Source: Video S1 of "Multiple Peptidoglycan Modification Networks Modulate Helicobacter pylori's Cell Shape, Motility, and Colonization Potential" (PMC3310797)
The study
The authors study genes that determine the cell shape of the stomach bacterium Helicobacter pylori. They compare shape mutants with wild-type in cell wall composition, motility and mouse stomach colonization.

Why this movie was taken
It belongs to the motility tests comparing helical wild-type cells with a cell-shape mutant lacking the gene csd4. Live cells from fresh liquid culture were concentrated, added to pre-warmed Brucella broth with 5% serum and no added polymer, and filmed at once on a depression slide. No fluorescent marker is mentioned; this is a greyscale transmitted-light view (60× objective, 600×). Frames are 0.1 s apart, for about 5 s; a clock at lower right of the last frame reads 5.257 s. No scale bar. The caption says csd4 mutant on the left and wild-type on the right, but the frames supplied look like one undivided field, so which strain or strains they show is unsure. Cell shape differences are not readily apparent at this magnification.

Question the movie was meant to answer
How do csd4 mutant and wild-type cells swim in broth, and does their motility differ?

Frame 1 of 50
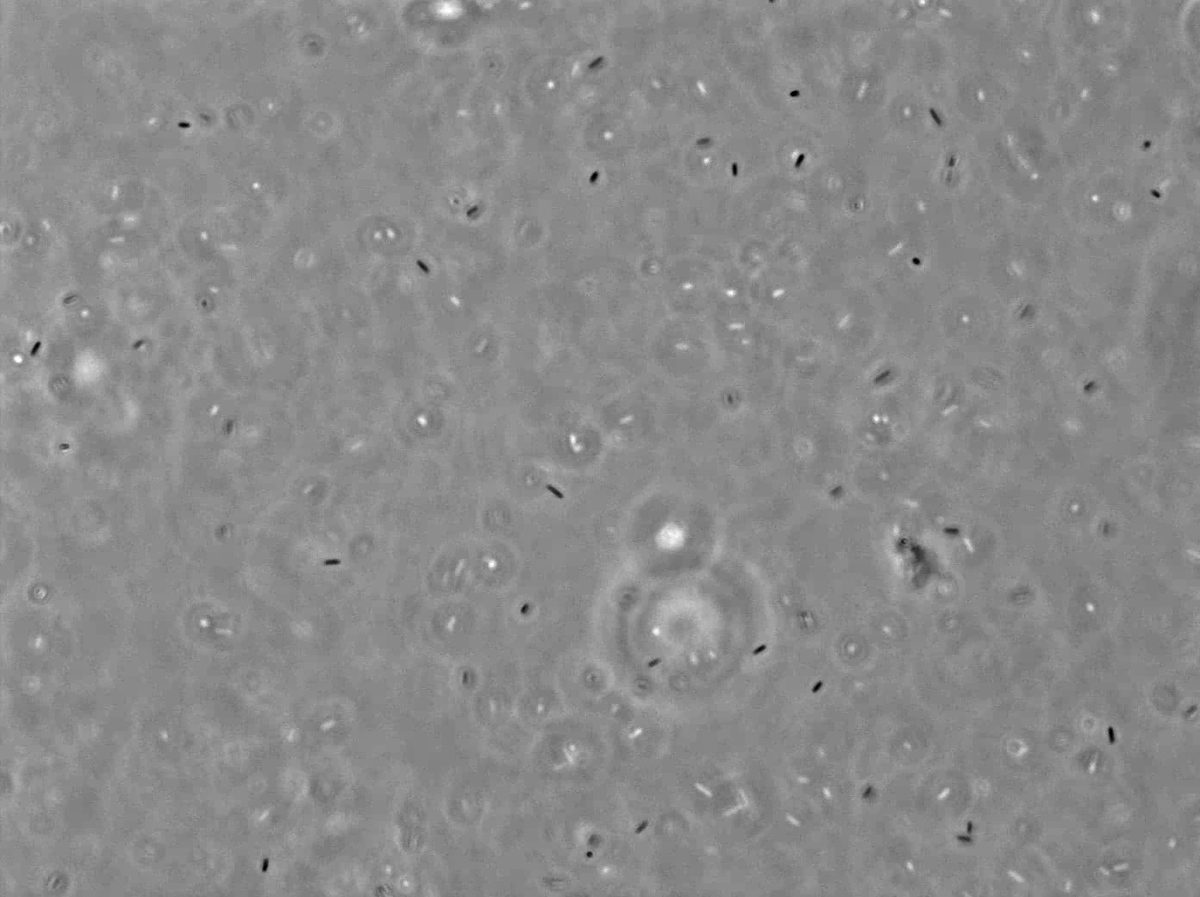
Helicobacter pylori cells are suspended through the depth of a drop of serum-supplemented broth. From other work, each cell carries a tuft of sheathed flagella at one pole, turned by motors that run on the proton gradient across the inner membrane; the body counter-rotates as the cell advances. Wild-type cells are helical because their peptidoglycan wall is trimmed and its crosslinks relaxed unevenly. Csd4 is a carboxypeptidase that shortens the wall's uncrosslinked tripeptides to dipeptides, and without it cells grow as straight rods. The flagella need not be affected, so comparing the strains asks whether a helical body itself adds corkscrew thrust. Broth without added polymer is a low-viscosity test, unlike gastric mucus, where that thrust might matter more.

The cells are mostly separate short rods pointing in many directions, with no shared alignment to suggest bulk flow or a common heading. Dark, sharp rods lie near the focal plane; bright or ringed ones are probably above or below it, and compact dots may be cells seen end-on. A few cells touch, and a dark irregular clump is probably aggregated cells or debris. Helical and straight bodies cannot be told apart here, so the strain stays open, and one frame cannot show which cells are swimming.

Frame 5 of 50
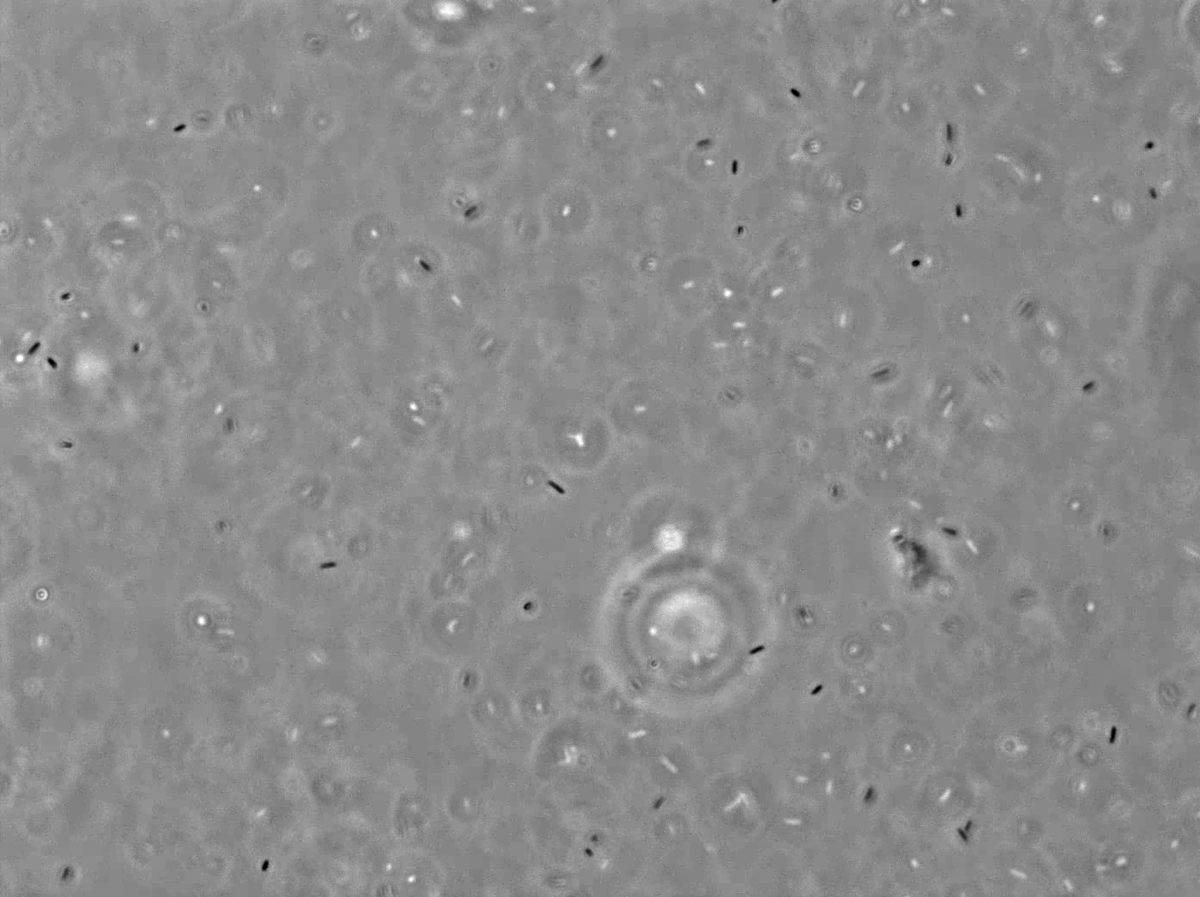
A minority of the cells are actively swimming, while most only jitter and turn in place. Over about 0.4 s, one rod below the large ringed object travels just over two body lengths at steady speed along its own long axis, and a neighbouring rod heads off in another direction. The aggregate stays put, so these runs reflect flagellar thrust rather than flow. They work out at roughly 5 to 6 body lengths per second, perhaps 10 to 15 µm/s if the cells are 2 to 3 µm long.

Some cells also move through the depth of the drop: a third steady swimmer blurs as it advances, and other cells enter or leave focus. Another rod shrinks to a dot without travelling, supporting the end-on reading. Touching cells flex from an L to a T, possibly because stuck partners pull against each other.

The near-stationary rods may be Brownian, with idle motors, or cells swimming weakly. Straight runs do not identify the strain.

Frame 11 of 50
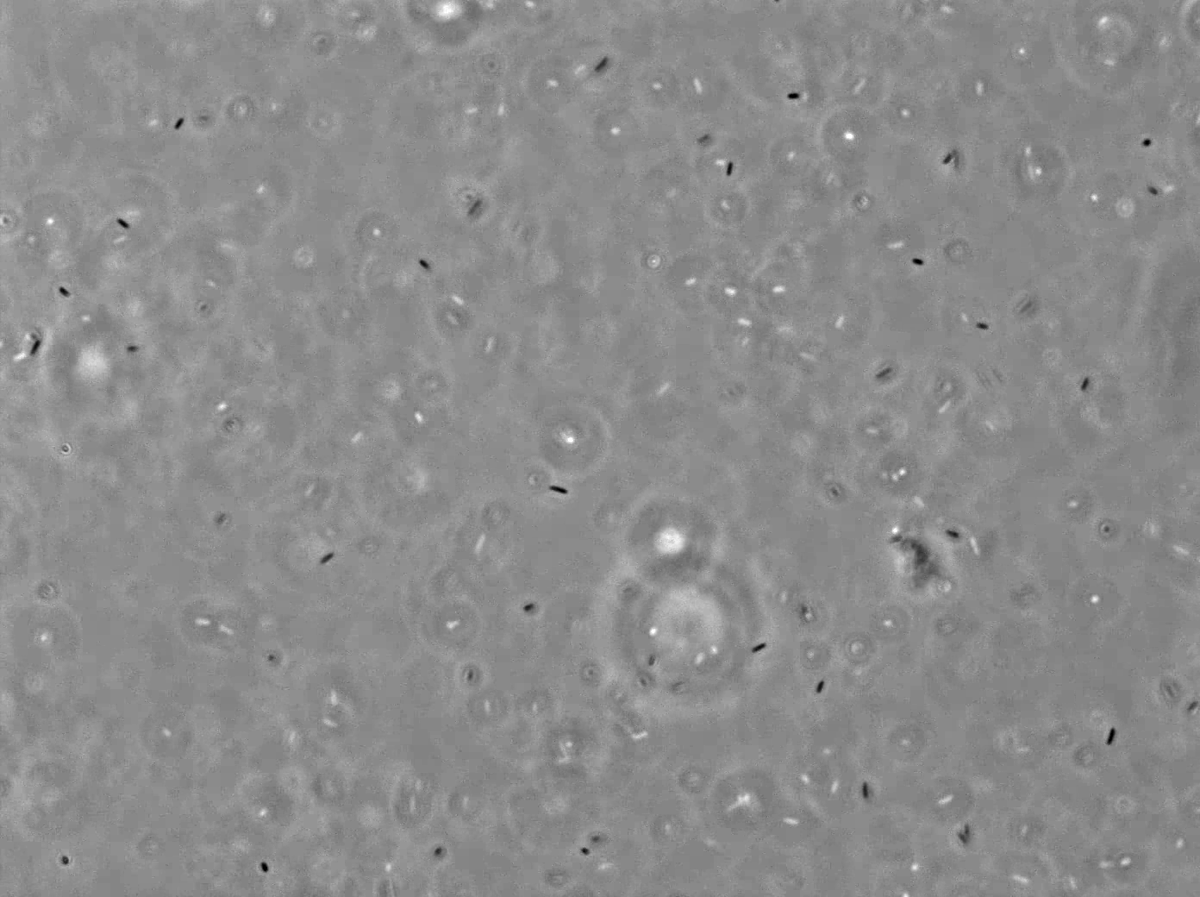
Over these 0.6 s the population still holds a few swimmers among many cells that only reorient, and the newest run matches the earlier pace. Near the left edge, a rod comes into focus and swims steadily at roughly 5 body lengths per second, its body tilted about 30° to its path. A bright rod below the ringed object reaches an almost stationary neighbour and overlaps it. It probably passes at another depth, although brief sticking is possible. Another dark swimmer nearby fades after about three frames, so its apparent stop may be a turn out of the focal plane.

Toward the upper right, a swimmer closes on a nearly stationary rod, lines up end to end with it, overlaps it and then shows as a blurred arm on the far side. The two began well apart, so this folding shape is more likely a crossing than a hinged pair. Above the aggregate, by contrast, two bright bodies stay together while moving about 4 body lengths per second, the angle between them flipping from frame to frame. They are probably linked cells with at least one working flagellar tuft.

The non-travelling rods swing by tens of degrees, as thermal rotation alone could do, so their motors may be idle. Strain cannot be told apart.

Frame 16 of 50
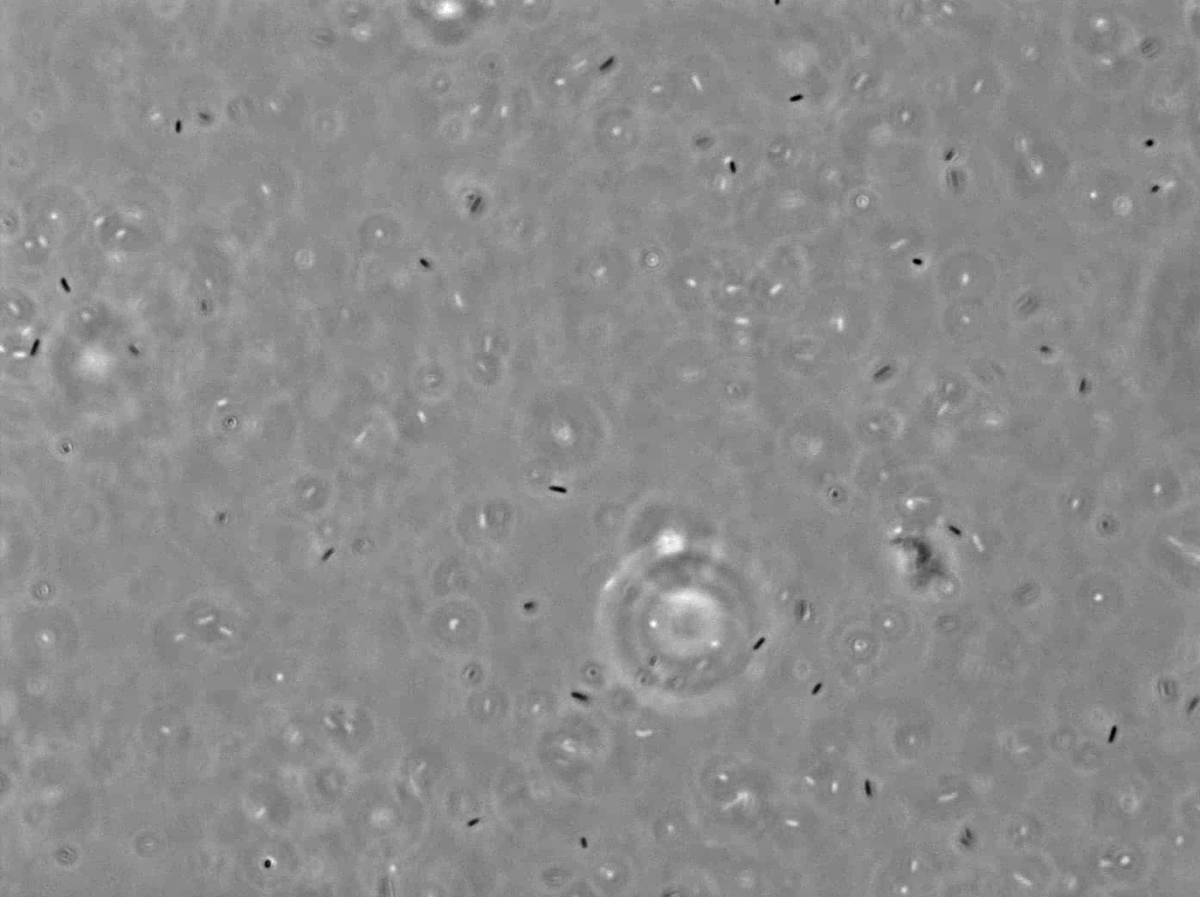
At least four cells hold steady runs for the 0.3–0.5 s I can follow them, so their motors are probably turning continuously: at this scale a cell stops almost instantly without thrust. Below the ringed object, one cell swims along its long axis at about half a body length per frame while sharpening into a dark rod. Near the bottom, another keeps a similar pace, resolving from a ringed spot into a rod, so both are also changing depth. A bright cell crosses the rim of the ringed object. At right of centre, a fourth cell covers about four body lengths in 0.5 s, roughly 8 per second, so swimmers differ in speed, perhaps through motor output or how level they swim.

Their headings diverge, which again excludes flow. None of these cells reverses, although *H. pylori* is known to do so. Meanwhile, most rods merely pivot in place. The variation between cells means a few tracks cannot reveal the strain.

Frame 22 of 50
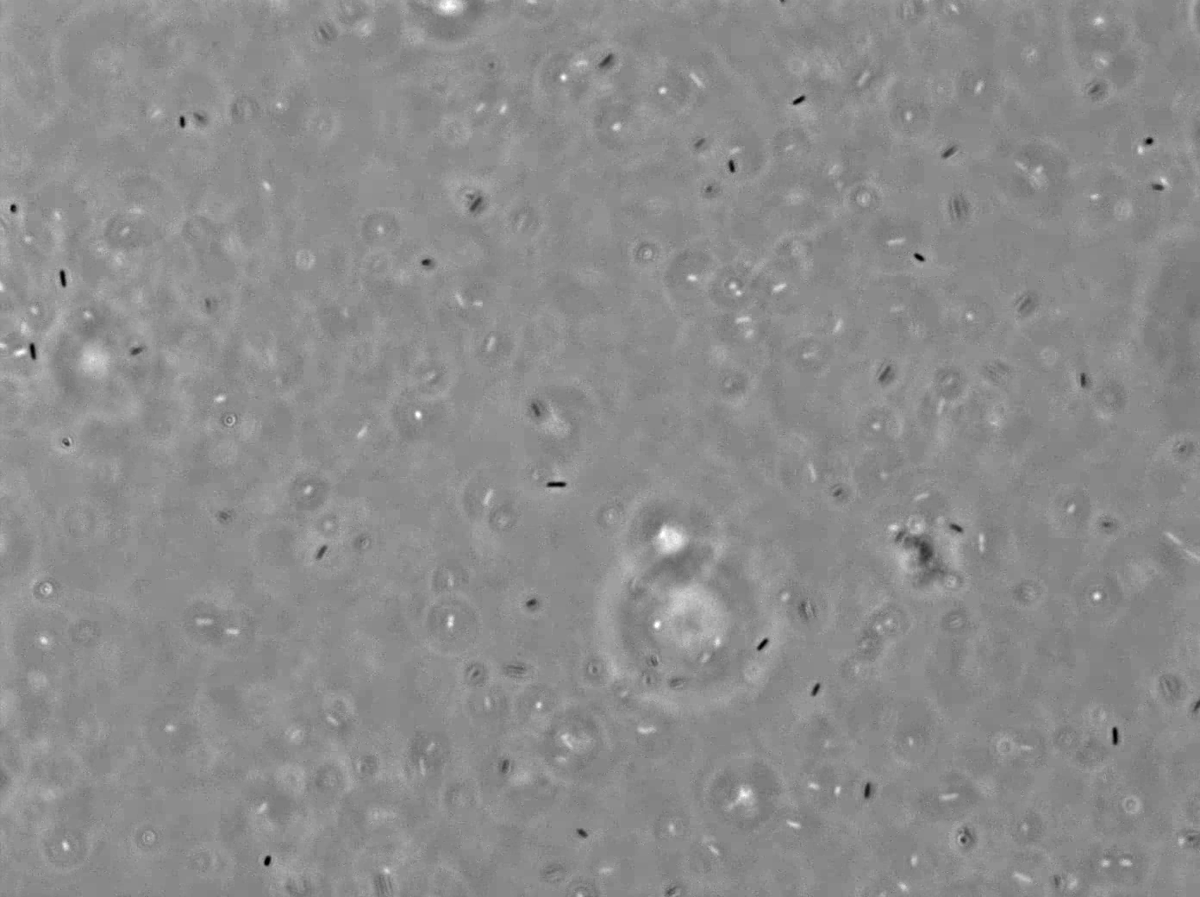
The swimmers' motors keep turning through longer runs: the rod below the ringed object, apparently the one followed before, holds its pace for another 0.6 s, covering about 3.5 body lengths (roughly 6 per second) without pausing or reversing. It had sharpened earlier and now fades into a striped blur, so it has probably crossed the focal plane on a slanting path rather than stopped. Speed varies widely between cells: well above and left of the ringed object, a bright swimmer covers more than one body length per frame, roughly 12 per second, and draws beside a stationary rod.

The cell from near the bottom travels at about 7 per second, but its body tilts back and forth almost every frame as its heading steepens. This wobble probably reflects the body counter-rotating against the flagella, which other work puts near 15 turns per second in broth (PMC10058440); ten frames per second cannot resolve that, and wobble alone would not reveal a helical body.

The bright cell at the ringed object's rim swims into a bright spot there and merges with it optically, leaving sticking or passing unresolved. Meanwhile, nearby dark rods only pivot, so swimming and non-swimming cells still share the same broth.

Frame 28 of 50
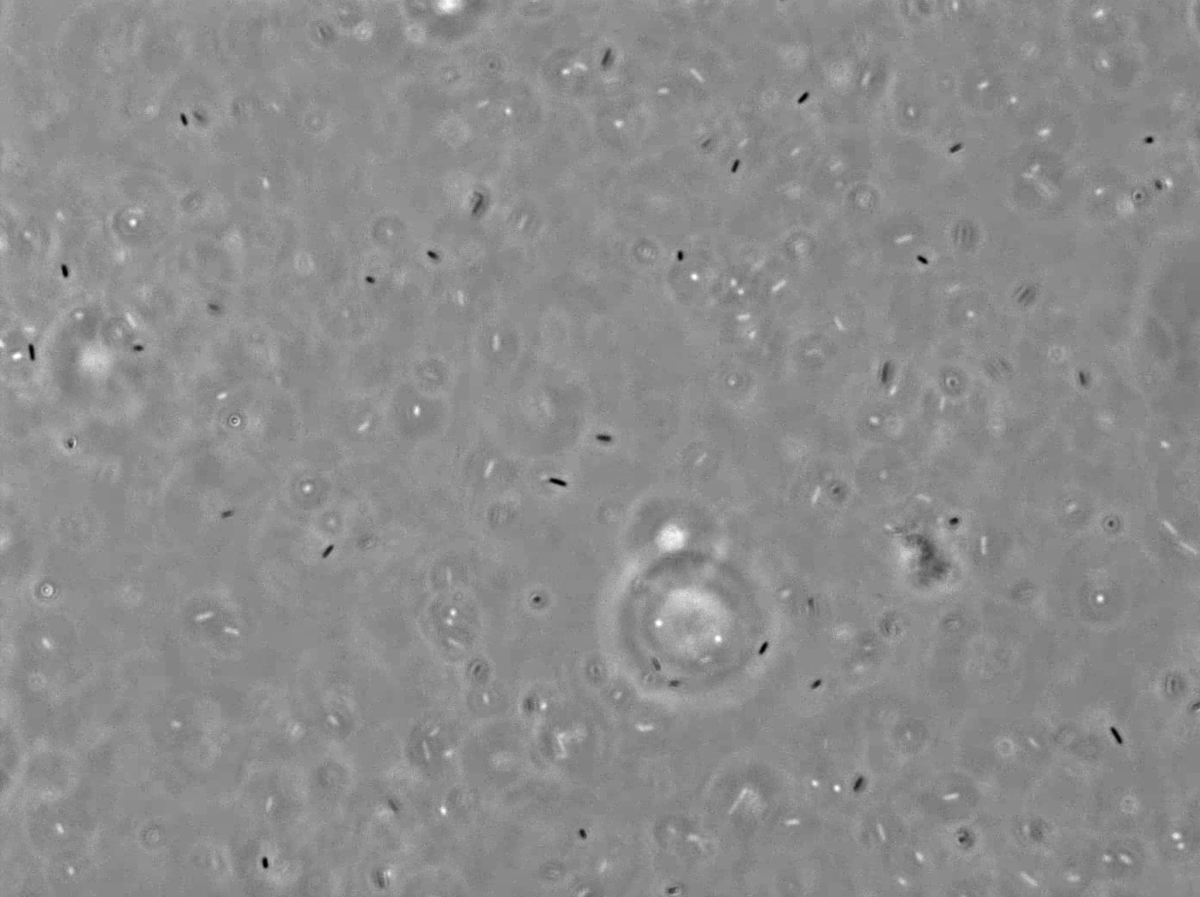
The swimmers keep up continuous thrust, and the bright cell left unresolved earlier did not stick: a rod on nearly the same heading emerges beyond the bright spot on the ringed object's rim and swims clear at roughly 7 to 8 body lengths per second. It most likely passed at a different depth.

Up and to the left of the ringed object, a blurred rod sharpens as it covers about four body lengths in 0.6 s, or 6 to 7 per second. Its path bends gradually and its long axis turns with it, with no pause or reversal. A straight swimmer would also bend like this through Brownian rotation, although uneven flagellar thrust could contribute. Below the ringed object, the cell from near the bottom climbs at a similar rate, still rocking, and a fourth comes into focus in the upper middle and swims off downward at about 8 per second. At the lower left corner, a bright cell runs faster still, near 9.

The nearby sharp rods tilt but make no net progress, so swimmers remain a minority. The spread of speeds shows that swimmers in one drop of thin broth differ, without revealing body shape or strain.

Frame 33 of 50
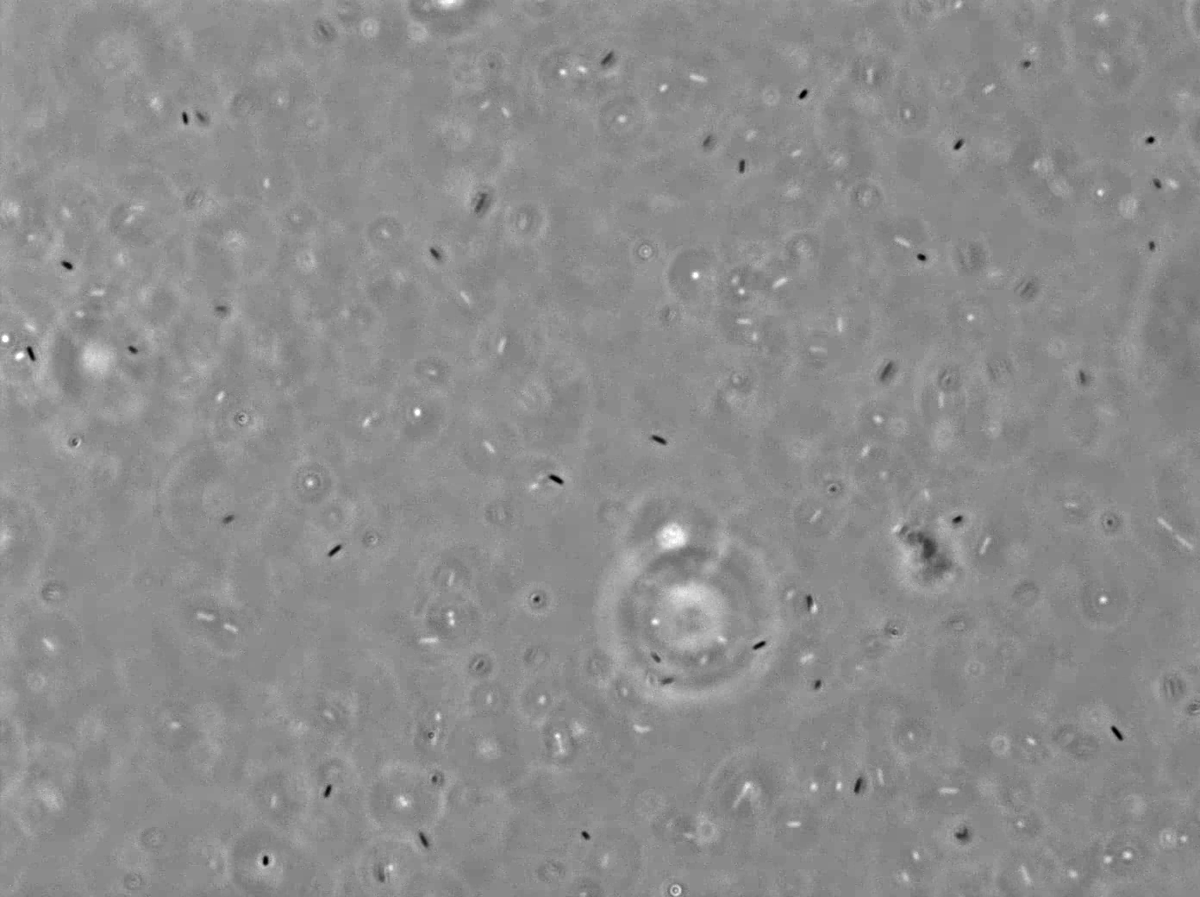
The swimmers keep pushing in fixed directions, so their flagellar motors still show no sign of stopping or reversing, but they differ in pace. The rod above and left of the ringed object, probably the one whose path bent earlier, now travels almost straight for 0.5 s at roughly 6 body lengths per second. Its body tilts slightly against this line of travel, as counter-rotation about an off-axis drive could produce, although thermal rotation could also contribute. At lower left, another cell comes up into clear view about twice as fast, near 12 per second. A dark cell in the upper left runs equally fast for three or four frames before fading into a ring.

Depth changes explain most other appearances. Near the upper right edge, a ringed spot becomes a dark rod while moving steadily downward; at lower left, a blurred rod sharpens at about 6 per second. The earlier upper-middle swimmer appears to continue down while fading into a ring, so it leaves focus rather than stopping.

Most sharp rods still only pivot, one at far left by tens of degrees. The twofold range of speeds among swimmers shows working motors but not the strain.

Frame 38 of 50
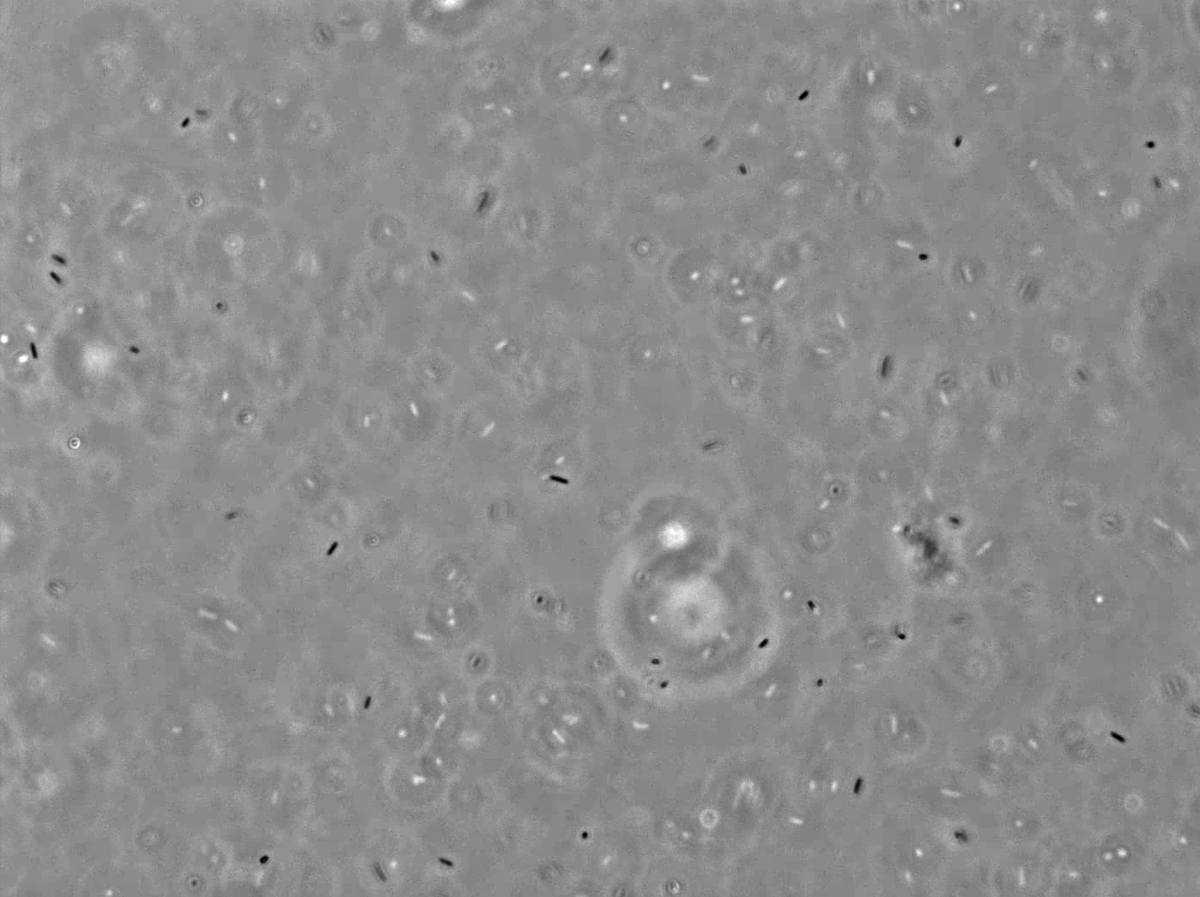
The swimmers differ in pace as well as heading. At lower left, one cell climbs along its long axis at about 1.3 body lengths per frame, keeping a straight line for the full 0.5 s. That is roughly 12 body lengths per second, about twice most runs. Faster motors, more flagella in the bundle, or simply swimming level so no speed is hidden in depth could all explain it. Near the bottom, the rod that sharpened earlier slows from about 6 to about 4 per second as its body swings to a shallower angle. Lower thrust, or more of its motion going into depth, could account for that.

The rod above the ringed object, probably the one followed earlier, keeps moving at about 6 per second but blurs, so it is leaving the focal plane rather than stalling. To its left, a bright cell slides past the end of a nearly stationary dark rod without dragging it along, so lasting adhesion is unlikely.

At far left, a ringed spot moves in, sharpens into a rod and draws beside a rod that was alone, so the new pair is a swimmer arriving through focus, not a division. This spread of speeds within one field makes strain assignment from single tracks still less secure.

